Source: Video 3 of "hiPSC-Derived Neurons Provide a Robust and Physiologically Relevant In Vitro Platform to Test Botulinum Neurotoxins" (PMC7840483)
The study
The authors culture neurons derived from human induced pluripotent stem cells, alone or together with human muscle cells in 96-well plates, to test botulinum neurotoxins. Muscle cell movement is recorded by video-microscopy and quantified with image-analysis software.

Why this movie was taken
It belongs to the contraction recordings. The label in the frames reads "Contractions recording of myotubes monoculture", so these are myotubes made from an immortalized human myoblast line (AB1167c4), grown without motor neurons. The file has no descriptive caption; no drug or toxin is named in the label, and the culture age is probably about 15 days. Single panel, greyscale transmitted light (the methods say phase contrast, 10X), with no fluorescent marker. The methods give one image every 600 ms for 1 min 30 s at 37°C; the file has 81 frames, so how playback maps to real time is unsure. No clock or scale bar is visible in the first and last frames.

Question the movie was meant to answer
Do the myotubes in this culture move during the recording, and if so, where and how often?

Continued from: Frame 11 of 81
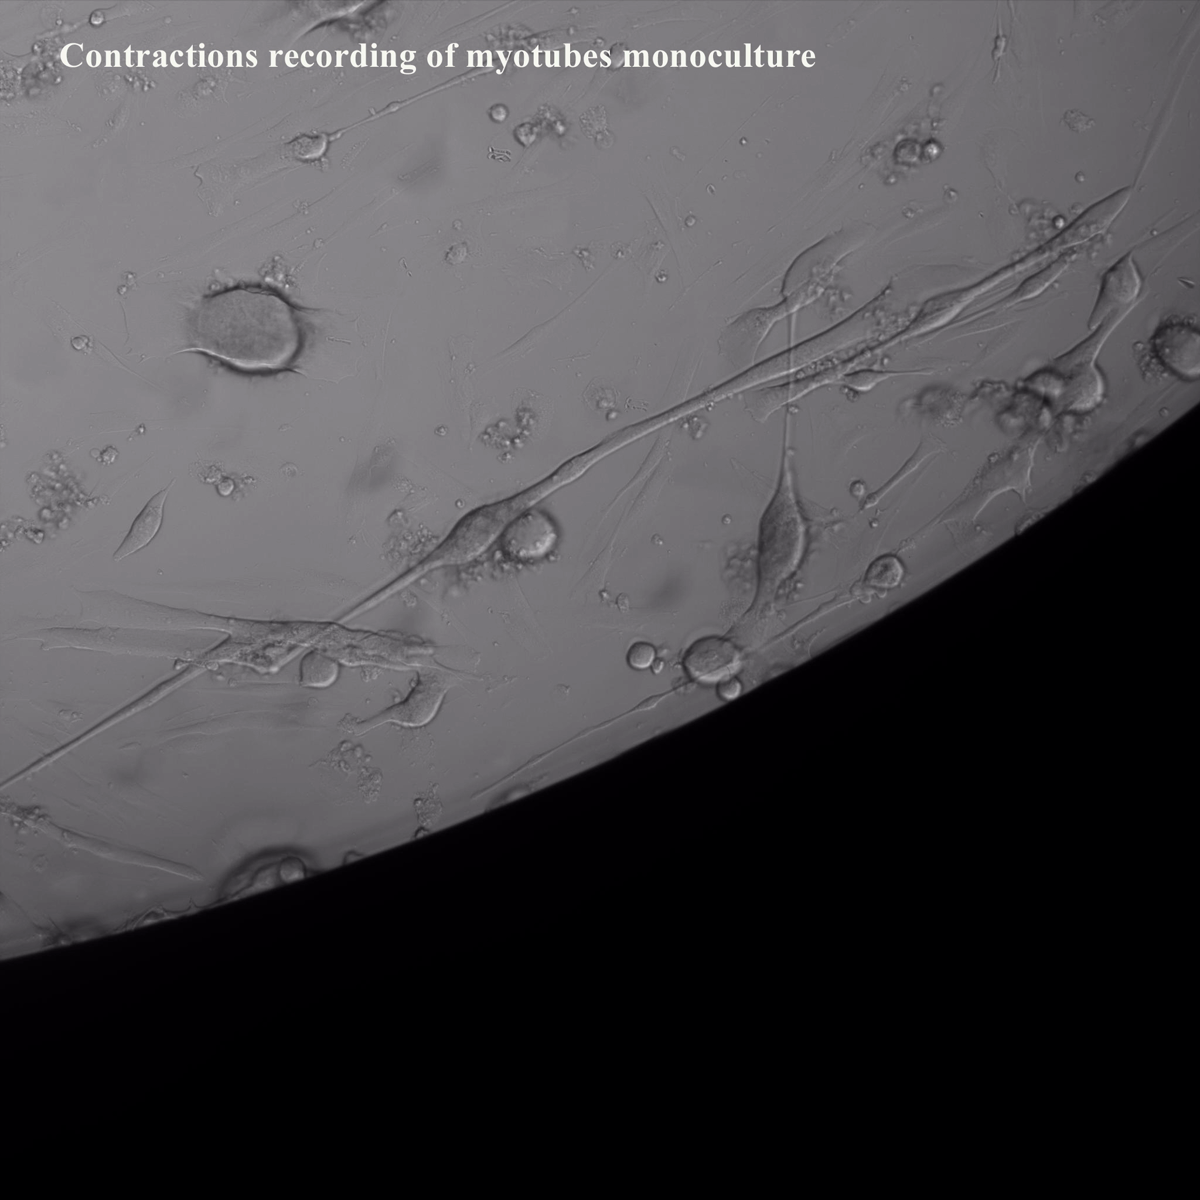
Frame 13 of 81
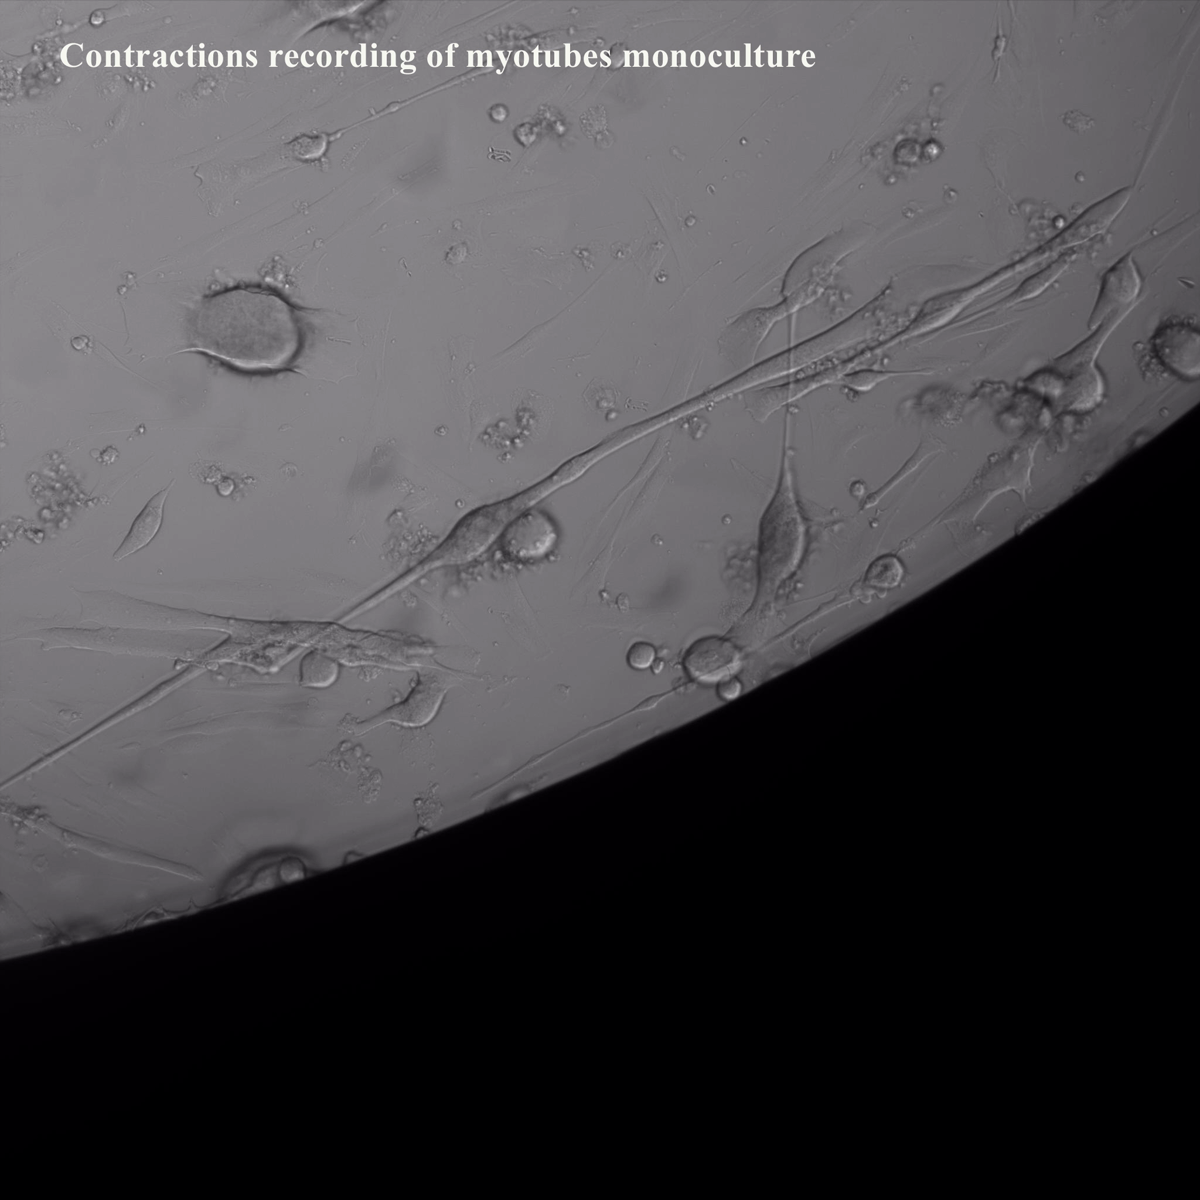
The myotubes stay at rest through these two further images, with no twitch in the long myotube or its neighbours. The long myotube offers a fine test here, because it carries a smaller bulge a short way along from its main swelling: if one segment of sarcomeres shortened while the ends stayed anchored, the two would shift relative to each other or to the granular clusters beside them. Their spacing holds, so neither whole-cell shortening nor a local contraction, such as a confined calcium release might cause, is resolved.

This makes a small local contraction in the long myotube less likely at the sampled moments, but calcium changes too weak to engage the sarcomeres would leave no trace in transmitted light. The nerve-free baseline remains quiet after 13 images, about 7 seconds if each is one 600 ms sample.

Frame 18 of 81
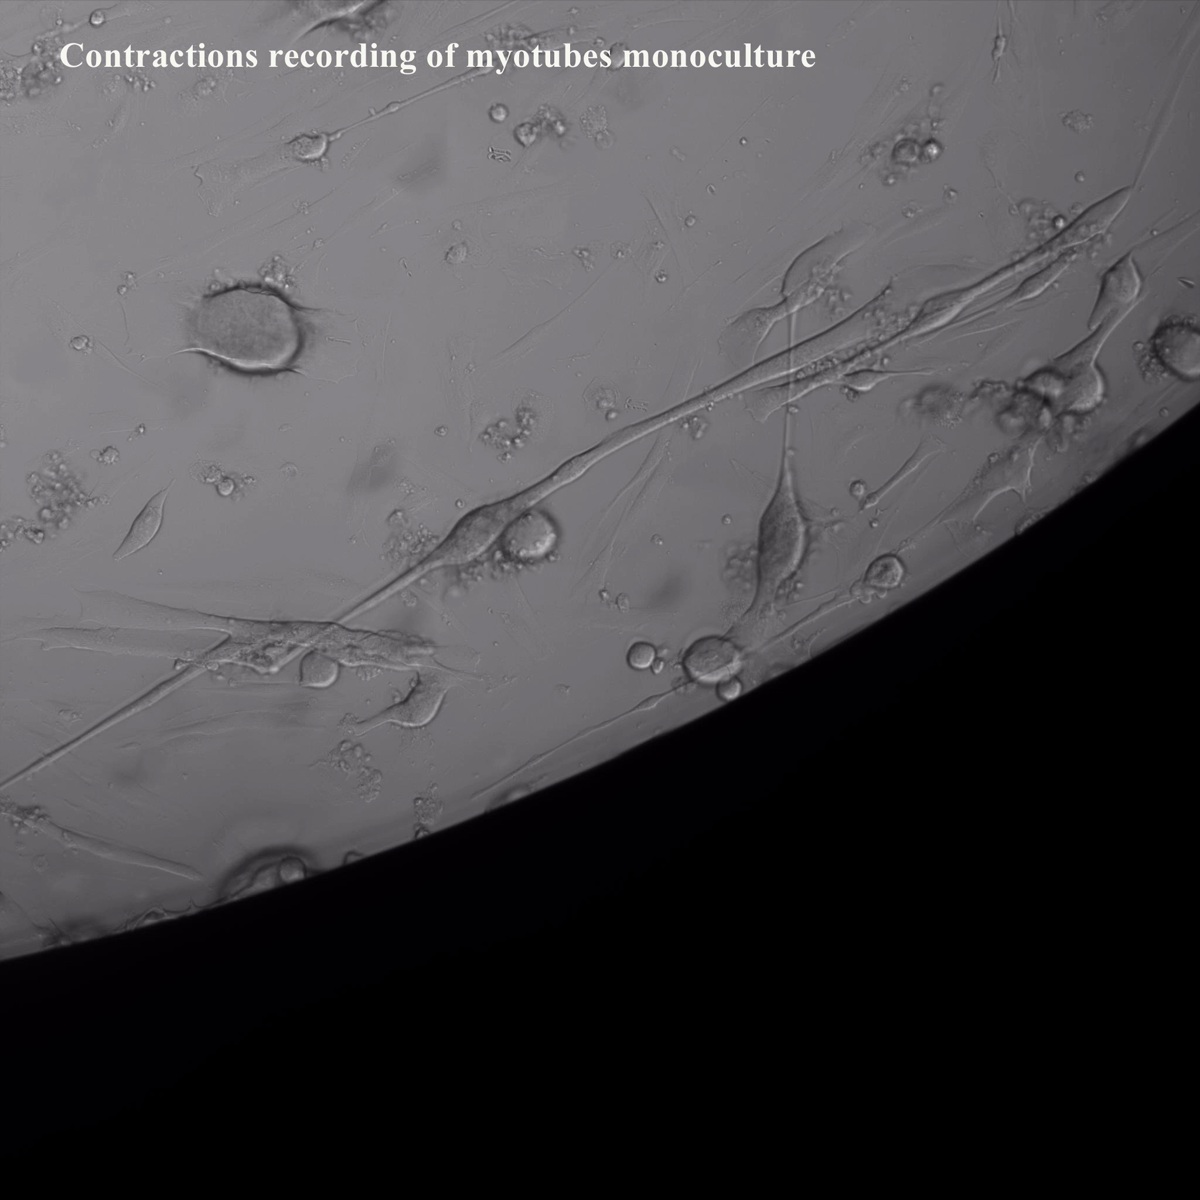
The myotubes stay at rest through five more images, while blebbing continues in the small lobed bodies near the wall. The long myotube keeps its line across the flat, overlapping cells near one end, and the large rounded body and the small spindle-shaped cell hold their shapes. The flat cells are not dragged, but the lobed fringe along one of their edges changes outline, as do the two granular bodies beyond the curved cell, one of which rounds up a projecting lobe. These changes are confined to the surfaces of those bodies and pull on no neighbour, so they probably come from the actin-myosin cortex rather than from sarcomeres.

This longer run, about 3 seconds at one image per 600 ms, adds a point about duration. A brief twitch could still fall between images, but a sustained contracture or a train of fused twitches, in which calcium stays high and cross-bridges keep cycling, would span several images and is not seen in the myotubes. Their membranes are probably not firing repeatedly, although weak or immature sarcomeres remain an alternative. At roughly 10 seconds in total, infrequent spontaneous twitches are still not excluded.

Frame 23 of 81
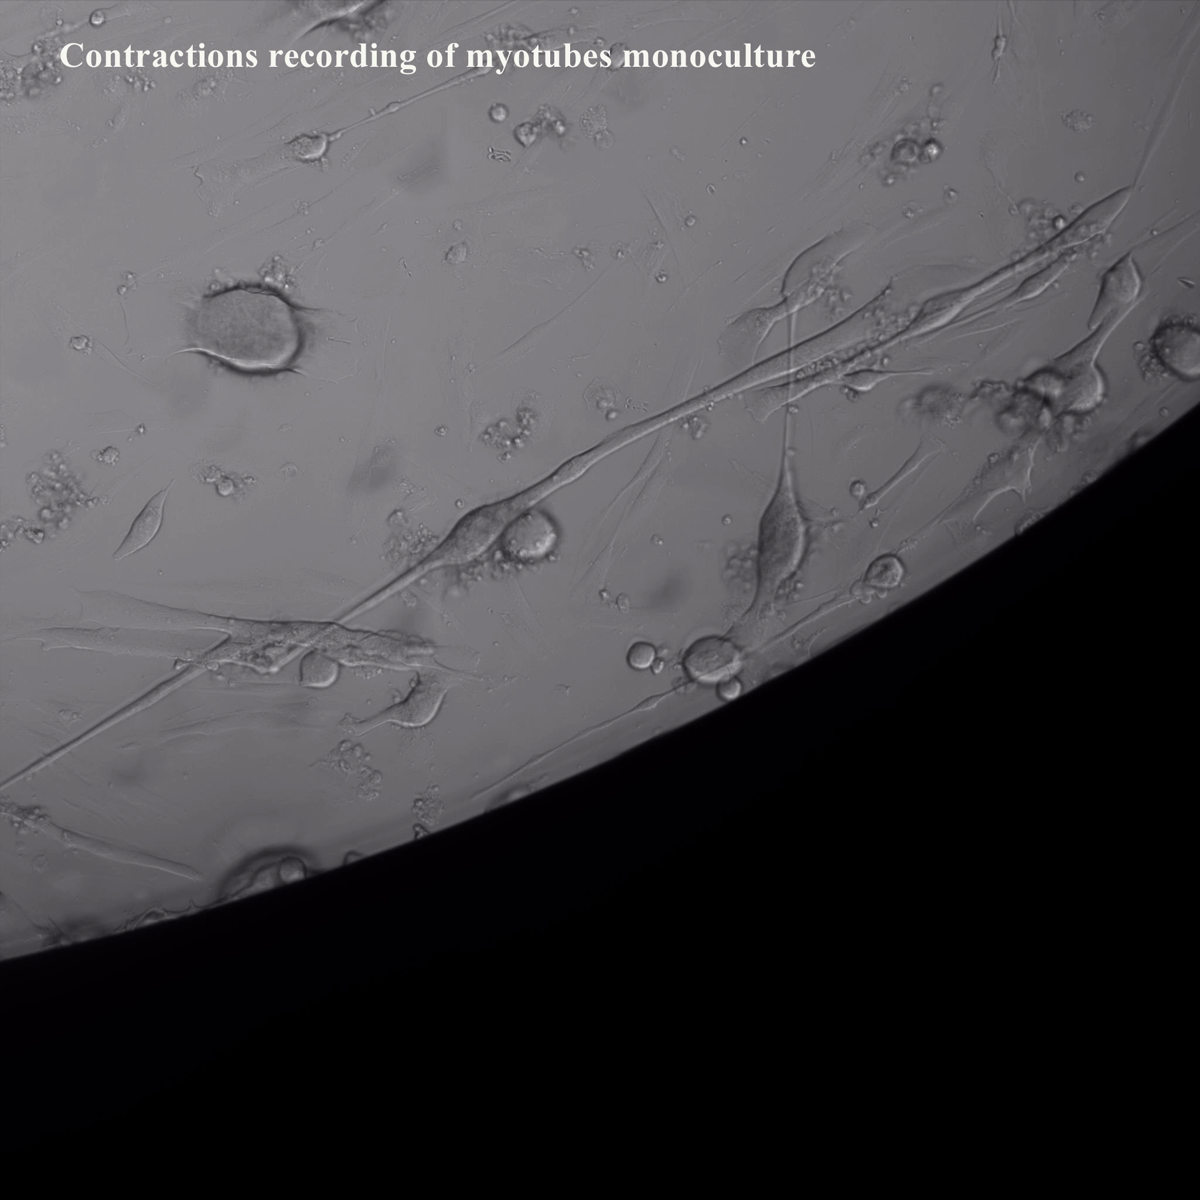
The myotubes stay at rest through five more images, with no shortening in the long myotube, in the slender cells bundled alongside its far end, or in the spindle-shaped cell whose process crosses it. The bundled cells are informative because they lie close enough that a twitch in one should slide it against the others, yet they keep their alignment.

The granular material now separates into two kinds. The large rounded body and the cluster beside the myotube's swelling hold their outlines, as settled remnants would. The lobed body between the curved cell and the well wall instead pushes out a bulge on one flank, and a dark body against the wall beneath it swells into a rounded cap. In other cells a bleb grows for about 10 to 30 seconds and is pulled back by a contracting cortex over one to two minutes (PMC4632591), so a bulge growing over some 3 seconds fits live or dying cells with a working actin-myosin cortex, although fluid entry into a dying cell could also swell it.

The nerve-free baseline is now quiet for about 13 seconds, if each frame is one 600 ms image. Regular spontaneous twitching every few seconds looks increasingly unlikely here, although rare or very brief twitches could still be missed.

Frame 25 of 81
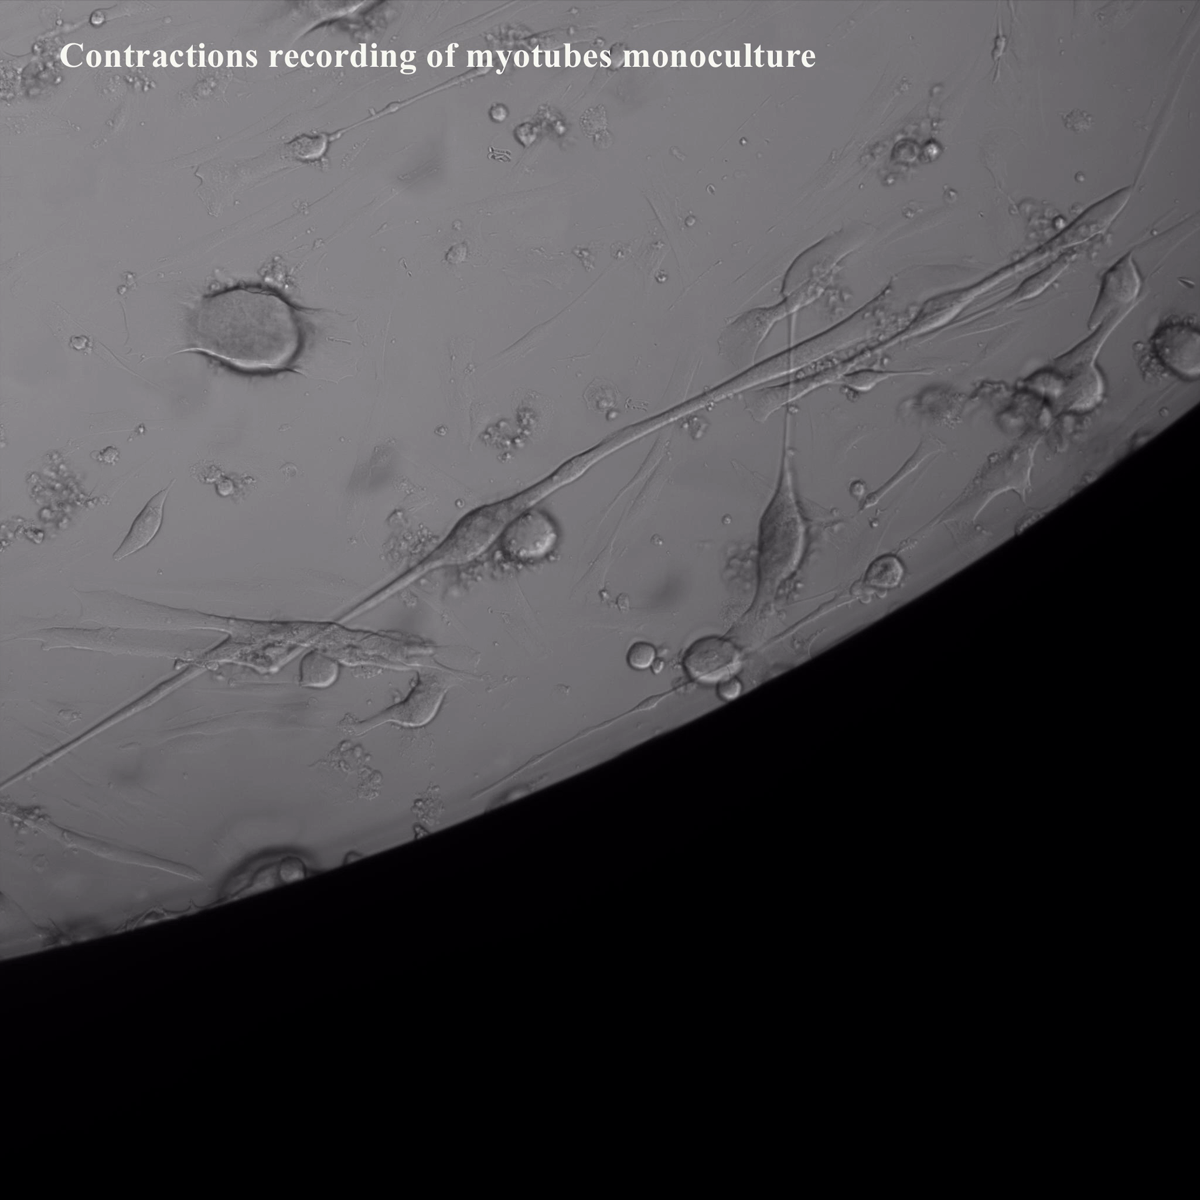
The myotubes stay at rest over these two further images, and no cell shortens or is pulled by a neighbour. The long myotube's swelling keeps its place against the rounded body and the granular cluster at its side. Near one end of the myotube, the curved cell next to the overlapping flat cells keeps both its bend and its short, tapered tail. A slender cell along the well wall, with a small bulge partway along its thin process, also holds its line; such a thin process should bow or slacken if the rounded cell near its end moved, and it does neither.

This adds only about 1.2 seconds, for roughly 14 seconds in all if each frame is one 600 ms image. The reading is unchanged: the nerve-free baseline is quiet at the sampled moments, and the stillness cannot distinguish electrically silent membranes from sarcomeres too immature to shorten visibly.

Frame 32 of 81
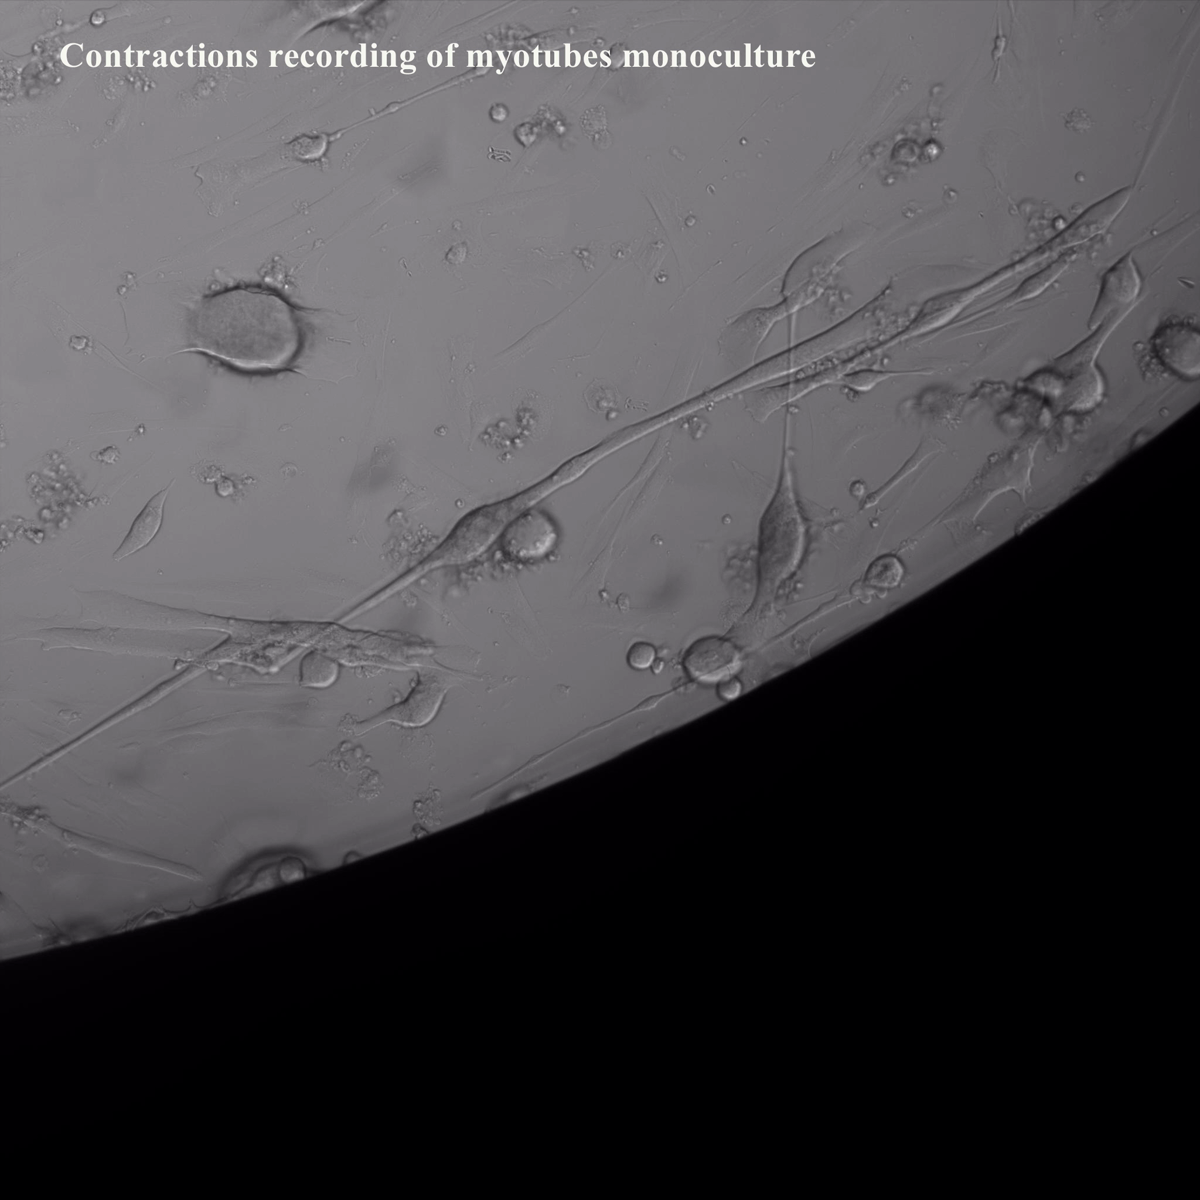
The myotubes stay at rest over these seven further images, with no shortening in the long myotube or in any cell it touches, while the small bodies near the wall keep blebbing. The rounded cell lodged among the flat, overlapping cells and the curved cell beside them keep their outlines, but the lobed fringe on the flat cells' edge is reshaped. On the lobed body next to the wall, one small bulge inflates from a speck to a full dome in about 4 seconds, and a bulge elsewhere on it, compact for most of the stretch, begins to spread out within about a second. Such growth of separate domes is easier to explain by blebbing than by loose debris jostling in the medium. No sarcomere is needed for it, and it shows that the recording can resolve small movements when they occur.

The endpoints add a point about lasting effects: a forceful twitch missed between images could still loosen an attachment or leave a neighbour displaced, yet the myotube's swelling, its crossing points and the granular cluster beside it have not visibly shifted. Weak twitches that relaxed fully would leave no such trace.

The nerve-free baseline is now quiet for about 19 seconds if each frame is one 600 ms image. Frequent self-generated contraction is increasingly unlikely here, but rare twitches remain possible.

